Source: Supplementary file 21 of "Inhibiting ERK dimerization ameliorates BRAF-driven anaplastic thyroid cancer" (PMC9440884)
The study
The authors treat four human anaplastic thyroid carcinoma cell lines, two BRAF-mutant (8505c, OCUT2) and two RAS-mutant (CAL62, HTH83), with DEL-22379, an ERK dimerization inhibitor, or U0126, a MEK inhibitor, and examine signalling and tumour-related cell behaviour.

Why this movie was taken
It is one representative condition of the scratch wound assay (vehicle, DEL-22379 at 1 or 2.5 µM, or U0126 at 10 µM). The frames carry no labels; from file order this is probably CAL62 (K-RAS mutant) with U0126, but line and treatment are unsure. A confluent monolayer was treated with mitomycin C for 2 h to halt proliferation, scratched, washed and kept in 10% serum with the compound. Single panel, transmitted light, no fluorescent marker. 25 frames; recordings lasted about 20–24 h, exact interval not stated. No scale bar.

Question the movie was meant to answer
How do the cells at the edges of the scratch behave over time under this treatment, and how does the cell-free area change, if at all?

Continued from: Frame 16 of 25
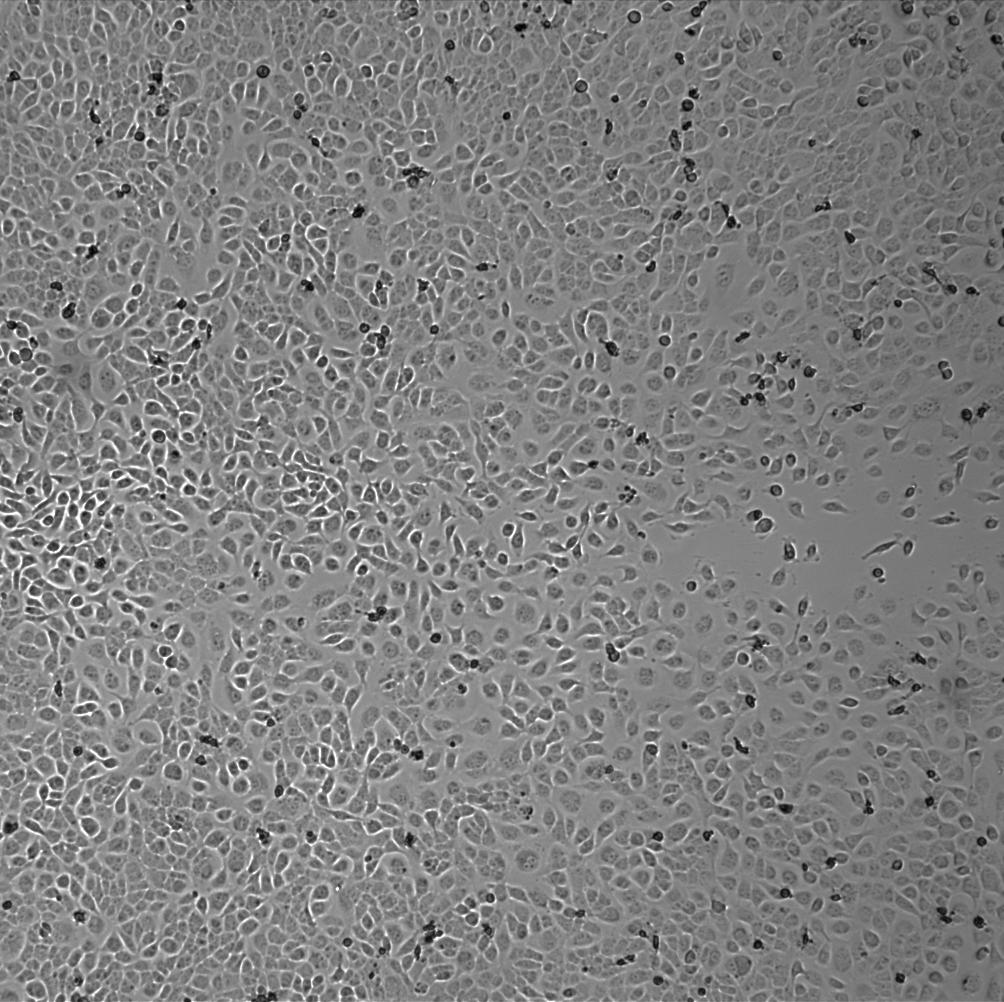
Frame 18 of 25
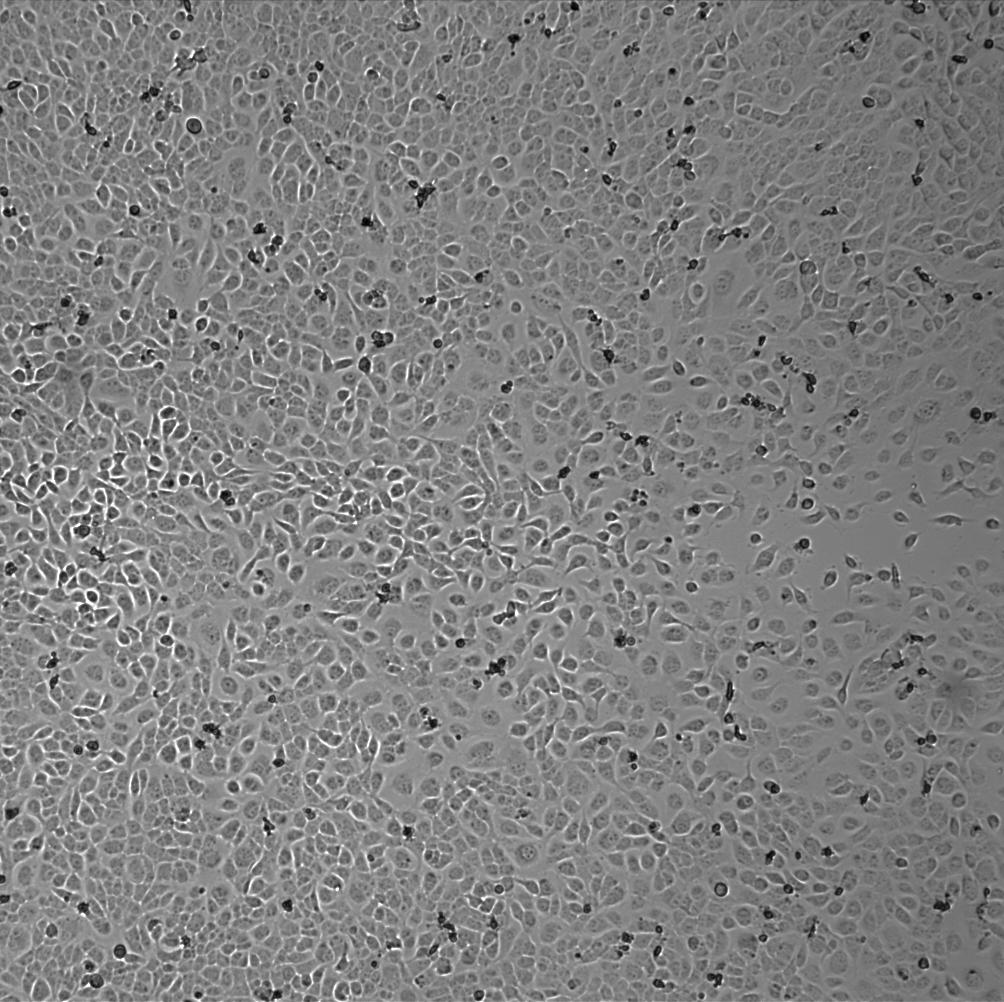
Closure is still running along the wound, but its tip has slowed: it moved about a tenth of the field's width, compared with a quarter in the previous interval. The easy merging of nearly touching fronts is probably over, so the remaining opening must be filled by cells that actually crawl. Several singles with pointed ends now lie mid-gap between the fronts, and the lower margin has crept up behind them. At least two scouts near the upper front have barely moved, so motility remains uneven.

In the older seam, some cells have become thin spindles lying parallel to the former wound, rather than pointing across it. They are probably squeezed between the two converging sheets and realign along the seam once free space is gone. Beside them, the upper sheet keeps settling into a flatter cobblestone. At least two smooth areas in this sheet contain a single large nucleus, so these are very spread cells, not holes.

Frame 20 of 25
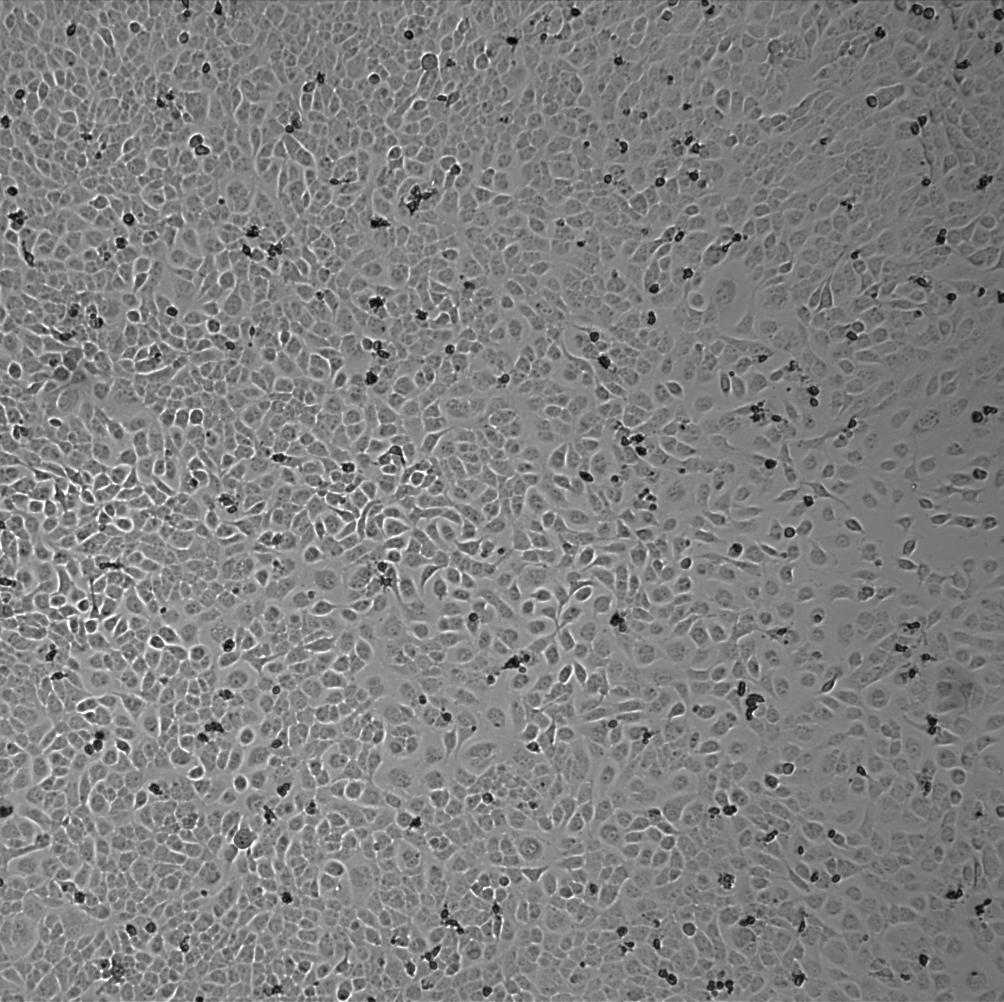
The cells have reduced the wound to a sparse notch at the far right, and they are filling it by spreading as well as crawling. The closing tip has moved about another tenth of the field's width, similar to the last interval. Where bare substrate lay just ahead of it, flat cells with clear nuclei and wide cytoplasm now sit well apart, so each covers a large area, as expected if division is rare. In the notch, singles from both sides form a loose line; one spindle-shaped scout has hardly moved.

In the middle of the older seam, the spindles have largely given way to plumper or crescent-shaped cells that curve around one another, and the upper cobblestone now reaches this zone. The alignment I described was thus probably a temporary response to squeezing. Cells farther left remain crowded and bright-edged. The very spread cell in the upper sheet stays in place while neighbours rearrange. If U0126 is present, near-complete closure shows that migration can proceed despite it, but it has taken nearly twice as many frames as in three companion movies that look like the same line, which had closed by frames 10–11.

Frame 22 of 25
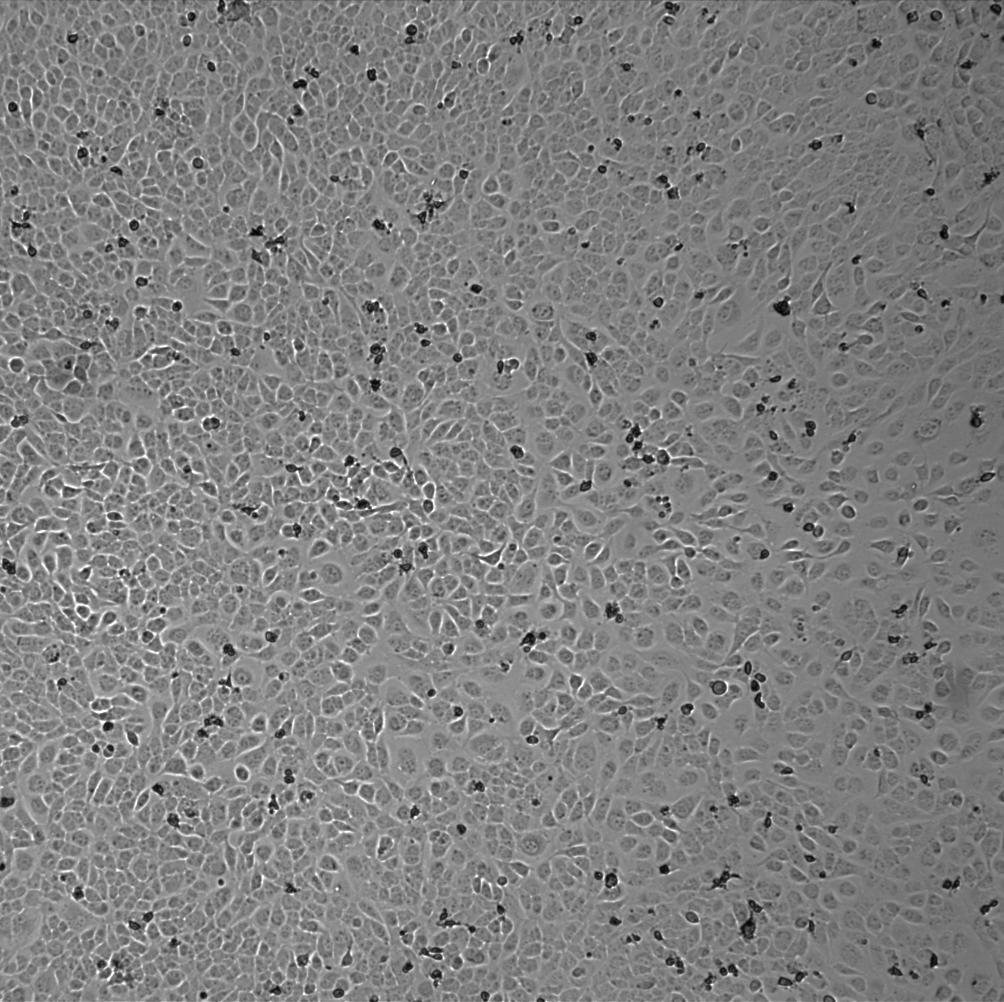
The cells have nearly erased the last opening: the notch now holds scattered flat cells, including one with a broad, faint body and a clear nucleus where substrate looked bare. Singles probably crawled in from both sides and then spread, so coverage precedes a tight sheet. Thin cytoplasm is faint in this dim corner, so small bare spots could remain.

The squeezing pattern has moved along the wound behind the closing tip. In the recently joined part, several cells have become slender spindles lying along the seam, while the crescent-shaped cells in the older middle seam have become more polygonal and closely packed. This sequence supports the idea that alignment is transient: converging fronts probably compress cells, which then exchange places and relax into cobblestone. The crowded left seam is also flattening, with weaker bright edges.

The very spread upper cell stays nearly in place. If U0126 is present, it prevents neither the final filling nor this remodelling.

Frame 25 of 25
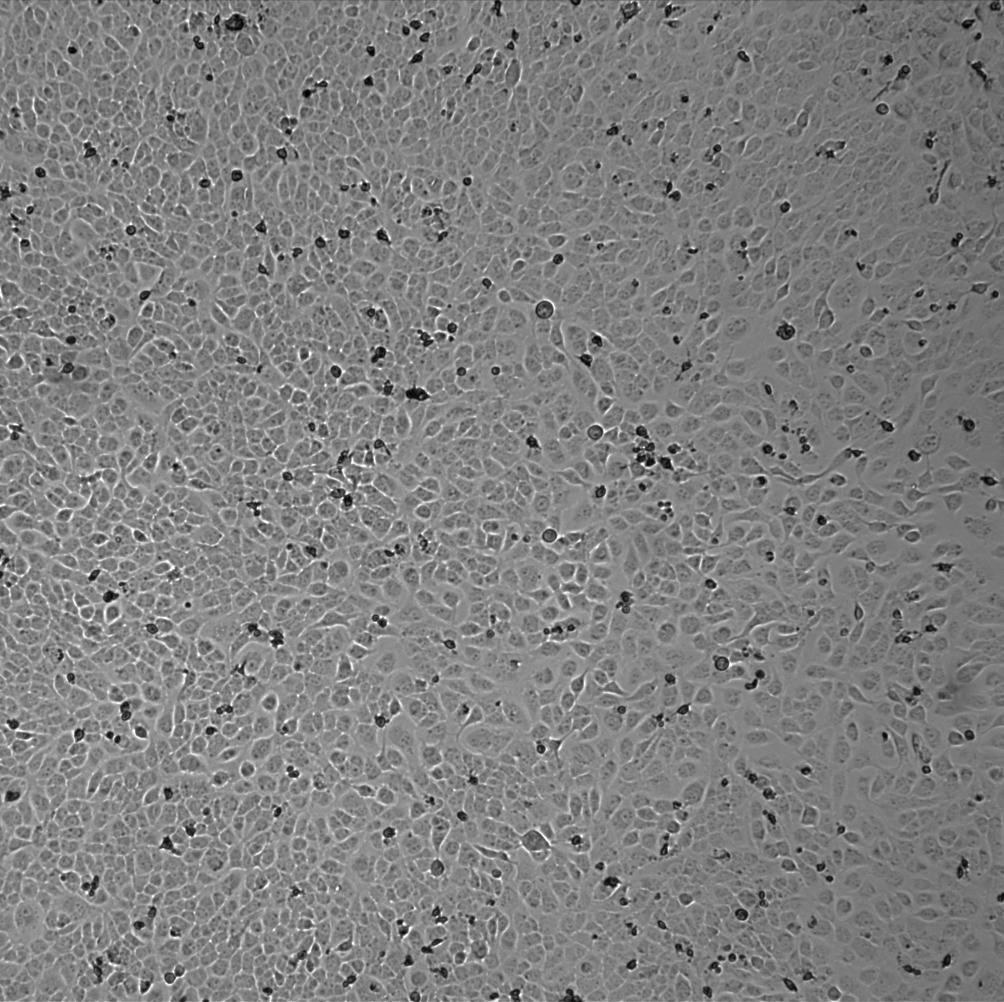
The cells have finished closing the wound as far as this view can show, and are now mainly rearranging within a continuous layer. Near the former notch, flat cells occupy almost all the space, although tiny bare spots could hide in the dim edge. Several slender cells there still stretch long, thin processes along the seam, so it is the least settled part. Farther back, the crowded seam has flattened further toward cobblestone, leaving small pockets of compact, bright-edged cells.

A few cells have become large, smooth spheres. One previously flat cell in the upper sheet rounded up in place, while another sphere has persisted throughout this interval. The persistent one is probably swollen, dying or stalled in mitosis, perhaps after mitomycin C damage or drug exposure; the newly rounded one could also be an ordinary mitosis, since one leader did divide earlier.

Overall, migration and spreading probably closed the gap. If U0126 is present, MEK inhibition did not prevent closure. It may have slowed it, because three companion movies that look like the same line closed in about half the frames, but their treatments are not labelled.

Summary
Carcinoma cells beside a scratch lose contact on one side, extend actin-driven protrusions and crawl into the space while followers move up. ERK signalling often supports this by regulating adhesion turnover and motility genes, but protrusion can also run through Rac and PI3K. If frames span 20–24 h evenly, each is 50–60 min. At frame 1, edge cells were compact around a gap about two-fifths of the field's height. They spread locally by frame 2 (~1 h), mainly on the lower side, and were clearly migrating by frame 5 (~3–4 h). Singles led at frame 8 (~6–7 h), when about half the gap remained, with cells several rows back also moving by frame 10. The fronts met on the left at frame 12 (~9–11 h), and closure then ran rightward along the wound, leaving a notch at frame 18 (~14–17 h). By frame 25 the layer was essentially continuous. Cells in the older seam crowded, elongated, then flattened into cobblestone. At least one leader divided (frames 12–14), so the mitomycin C block was not complete, but migration and spreading probably did most of the work.

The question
Edge cells protruded, separated partly from their neighbours and crawled from both sides, with scattered leaders and moving followers. The cell-free area shrank throughout: to about three-quarters of its start at frame 5, half at frame 8, a third at frame 10, one tapering opening at frame 14, a notch at frame 18 and essentially nothing at frame 25, apart from possible tiny spots in the dim edge. The compound, whatever it was, did not prevent closure. It probably went with slower closure: three companion movies that look like the same line (supplementary files 18–20) began with similar gaps (37–38% of the field, against 39% here), reached half closure at frames 6–7 and closed by frames 10–11, whereas this one needed until about frame 18–20. The difference was small at frame 5 and large from frame 8. That fits U0126 slowing migration, but treatments are unlabelled, each condition is one field, and the companions were slightly denser at the start. Labelled replicates and phospho-ERK measurements would settle it.

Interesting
The left closed first although its gap was about as wide as the right's at frame 1. The sheets were roughly 15% denser there, and survivors lay in the gap. Crowding may push cells outward, or survivors may act as bridges. The pattern is clear, the cause uncertain. Varying seeding density, removing survivors and measuring traction forces would separate these.

Cells in the fresh seam became spindles lying along it, then relaxed into cobblestone (frames 18–25). This could be compression between colliding fronts or contact-guided turning. I am fairly confident of the sequence, less of the cause. Tracking labelled cells while inhibiting ROCK or myosin, or blocking cadherins, would test it.

A few very large, flat cells, some with large nuclei, moved little while neighbours rearranged (frames 8–18). They may be polyploid or senescent, existing beforehand or enlarged by mitomycin C. Their size and slowness are clear, their identity a guess. DNA-content imaging, senescence staining and a no-mitomycin control would help; the same control would show how much leftover division matters.

